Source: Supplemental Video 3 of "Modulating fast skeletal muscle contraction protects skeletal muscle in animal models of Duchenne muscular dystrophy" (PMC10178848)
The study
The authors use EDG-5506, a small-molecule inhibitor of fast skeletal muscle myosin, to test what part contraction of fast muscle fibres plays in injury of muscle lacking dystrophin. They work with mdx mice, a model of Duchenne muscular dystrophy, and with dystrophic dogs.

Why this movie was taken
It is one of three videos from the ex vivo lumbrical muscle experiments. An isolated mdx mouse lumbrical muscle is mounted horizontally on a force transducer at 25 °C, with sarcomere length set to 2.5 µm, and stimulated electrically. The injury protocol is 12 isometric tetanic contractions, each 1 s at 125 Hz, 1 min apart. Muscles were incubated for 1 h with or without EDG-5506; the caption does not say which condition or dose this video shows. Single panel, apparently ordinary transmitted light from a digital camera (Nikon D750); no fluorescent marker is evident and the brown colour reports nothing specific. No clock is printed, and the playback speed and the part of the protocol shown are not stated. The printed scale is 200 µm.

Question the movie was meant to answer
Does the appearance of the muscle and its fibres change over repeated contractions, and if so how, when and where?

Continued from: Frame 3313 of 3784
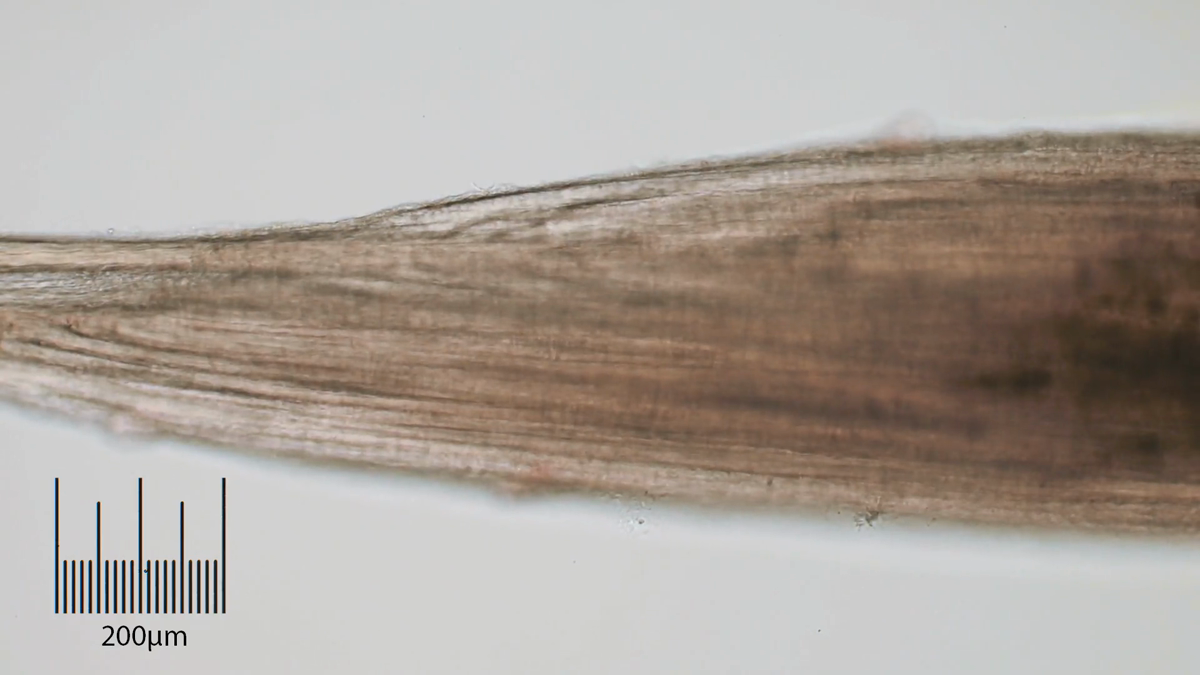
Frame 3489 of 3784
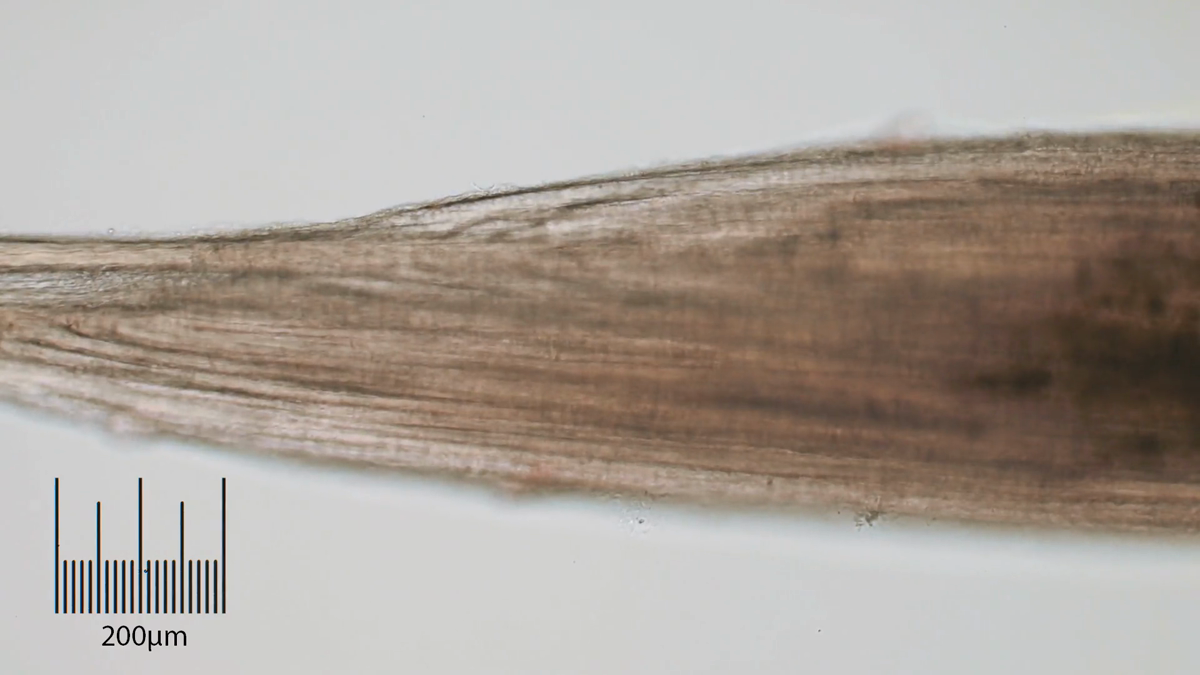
The muscle contracts a nineteenth time, strongly, and relaxes. At frame 3424 the belly margin opposite the tendon shoulder bulges about 15-21 µm and the fibres are drawn away from the tendon by some 10-20 µm; by frame 3431 only a slow remainder is left. The full movement right after the small one at frame 3249 confirms that the small movements reflect when the cycle was seen, not a muscle that sometimes fails.

Compared with the second contraction, at frame 365, the margin moves about 10% less. That small decline could be mild fatigue or force loss in some fibres, but slack taken up in the tendon would also reduce the movement, and bulge is not force.

Between contractions the resting architecture persists: fibres run continuously into the tendon, and no new dense segment or retracted end appears. Most fibres in view have probably avoided hypercontraction while still contracting and relaxing, although membrane leakage remains invisible.

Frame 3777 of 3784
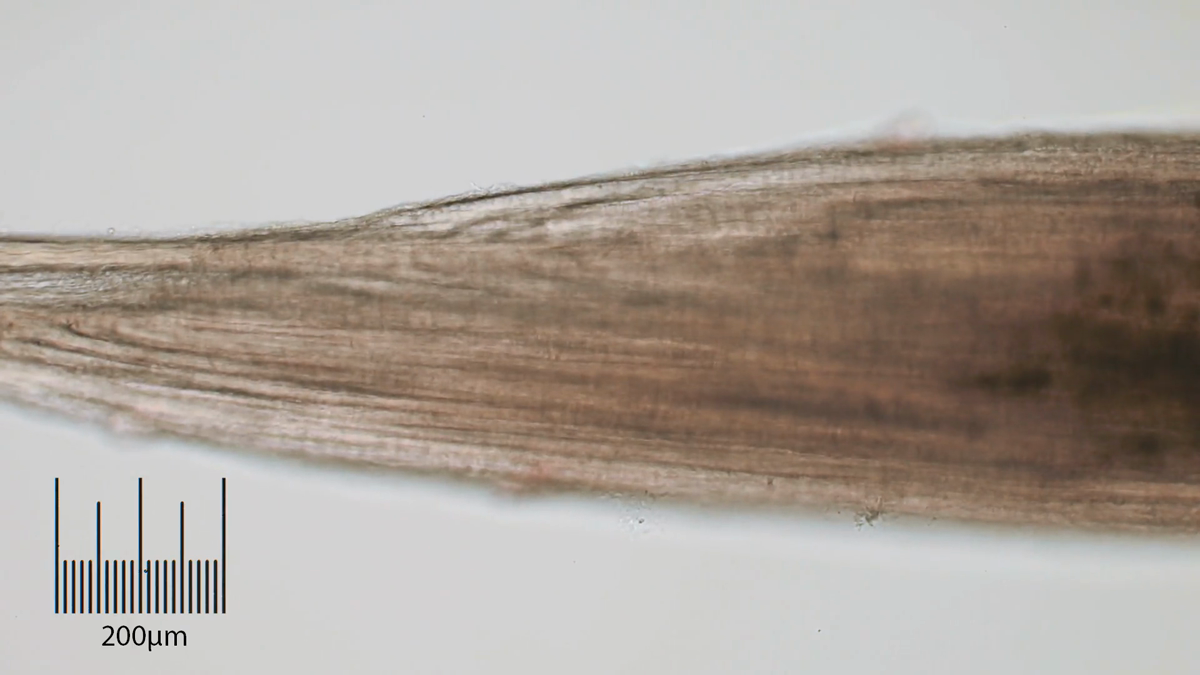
The muscle makes one more contraction, the twentieth, and ends the movie relaxed. At frame 3606 the belly margin opposite the tendon shoulder stands about 7-12 µm out and it recovers further by frame 3613, a size in keeping with a sample taken during relaxation. The fibres then hold their smooth course into the tendon, and the elongated dense patch keeps its length and its gap from the darker belly.

Across the whole movie, about 20 regular tetani each bulge the belly and recover, with only a slight decline in movement. The resting muscle resettles by a few micrometres and its belly narrows by about 2%, but no clot, retracted end or contracture appears.

Fibres in view have therefore probably avoided calcium-driven hypercontraction despite continued activity. That is what lower fast-myosin force under EDG-5506 would predict, since less stress would reach a membrane lacking dystrophin. Untreated fibres with leaks too small to see, or injury outside the view, could look the same, so force and membrane-permeability measurements are needed to decide.

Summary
This mdx lumbrical contracts about 20 times, relaxes after each contraction and keeps its structure. When stimulated, fibres normally release calcium and cross-bridges pull on the tendon until calcium is pumped back. Here each contraction pushes the belly margin out by up to about 20 µm and draws the visible end away from the tendon by 10-20 µm. Contractions recur every 180 frames or so, from about frame 183 to 3606. The full bulge lasts about three or four frames, most of it is lost over the next few, and a residue of a few micrometres fades over tens of frames. If 180 frames is one minute, this fits a 1 s tetanus each minute, although 20 exceeds the stated 12. The apparently weak events (near 547, 1268, 2528 and 3249, for example) are contractions sampled during relaxation.

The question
The movie answers partly. During contractions the belly bulges and the tendon tissue is drawn, as at frames 365, 1443 and 2703, and both recover. Between contractions the fibres and dense patches keep their form. The lasting changes are small: a shift of 2-3 µm after the first contraction, then a slow creep of a few micrometres with about 2% narrowing of the belly, mostly in the first half. At matching phases the margin moves about 10% less near frame 3424 than near 365, so movement is largely kept. No clot, retracted end or contracture is resolved. This absence is meaningful, because in another lumbrical of the same study (Supplemental Video 1), filmed on a similar rhythm, a dense clot is visible by frame 932, after the fifth contraction, and many more follow. The contrast fits EDG-5506 protection here, but neither condition is stated, force and membrane leakage are unknown, and only part of the muscle is in view.

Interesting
1. The visible stretch widens and moves away from the tendon without measurably shortening. Shortening may be concentrated beyond the view, or the muscle may roll or round up. Confidence is high for the movement, low for its cause. Tracking sarcomere length along the whole muscle by laser diffraction during a tetanus would test it.

2. Large bulges persist to the nineteenth contraction, and the late stage of relaxation looks alike throughout. Fibres probably retain activation and calcium reuptake, although bulge size is not force, since a more compliant tendon could mask a loss. Confidence is high for persistence, low for force. Synchronised force and high-speed width recordings, with and without drug, would show whether they diverge.

3. Dense belly patches existed at the start and did not spread. They could be thickness, or older lesions whose neighbours resist hypercontraction. Confidence is high for stability, low for identity. Calcium imaging with a membrane-impermeant dye, then sectioning for central nuclei, fibrosis and fibre type, would separate these.

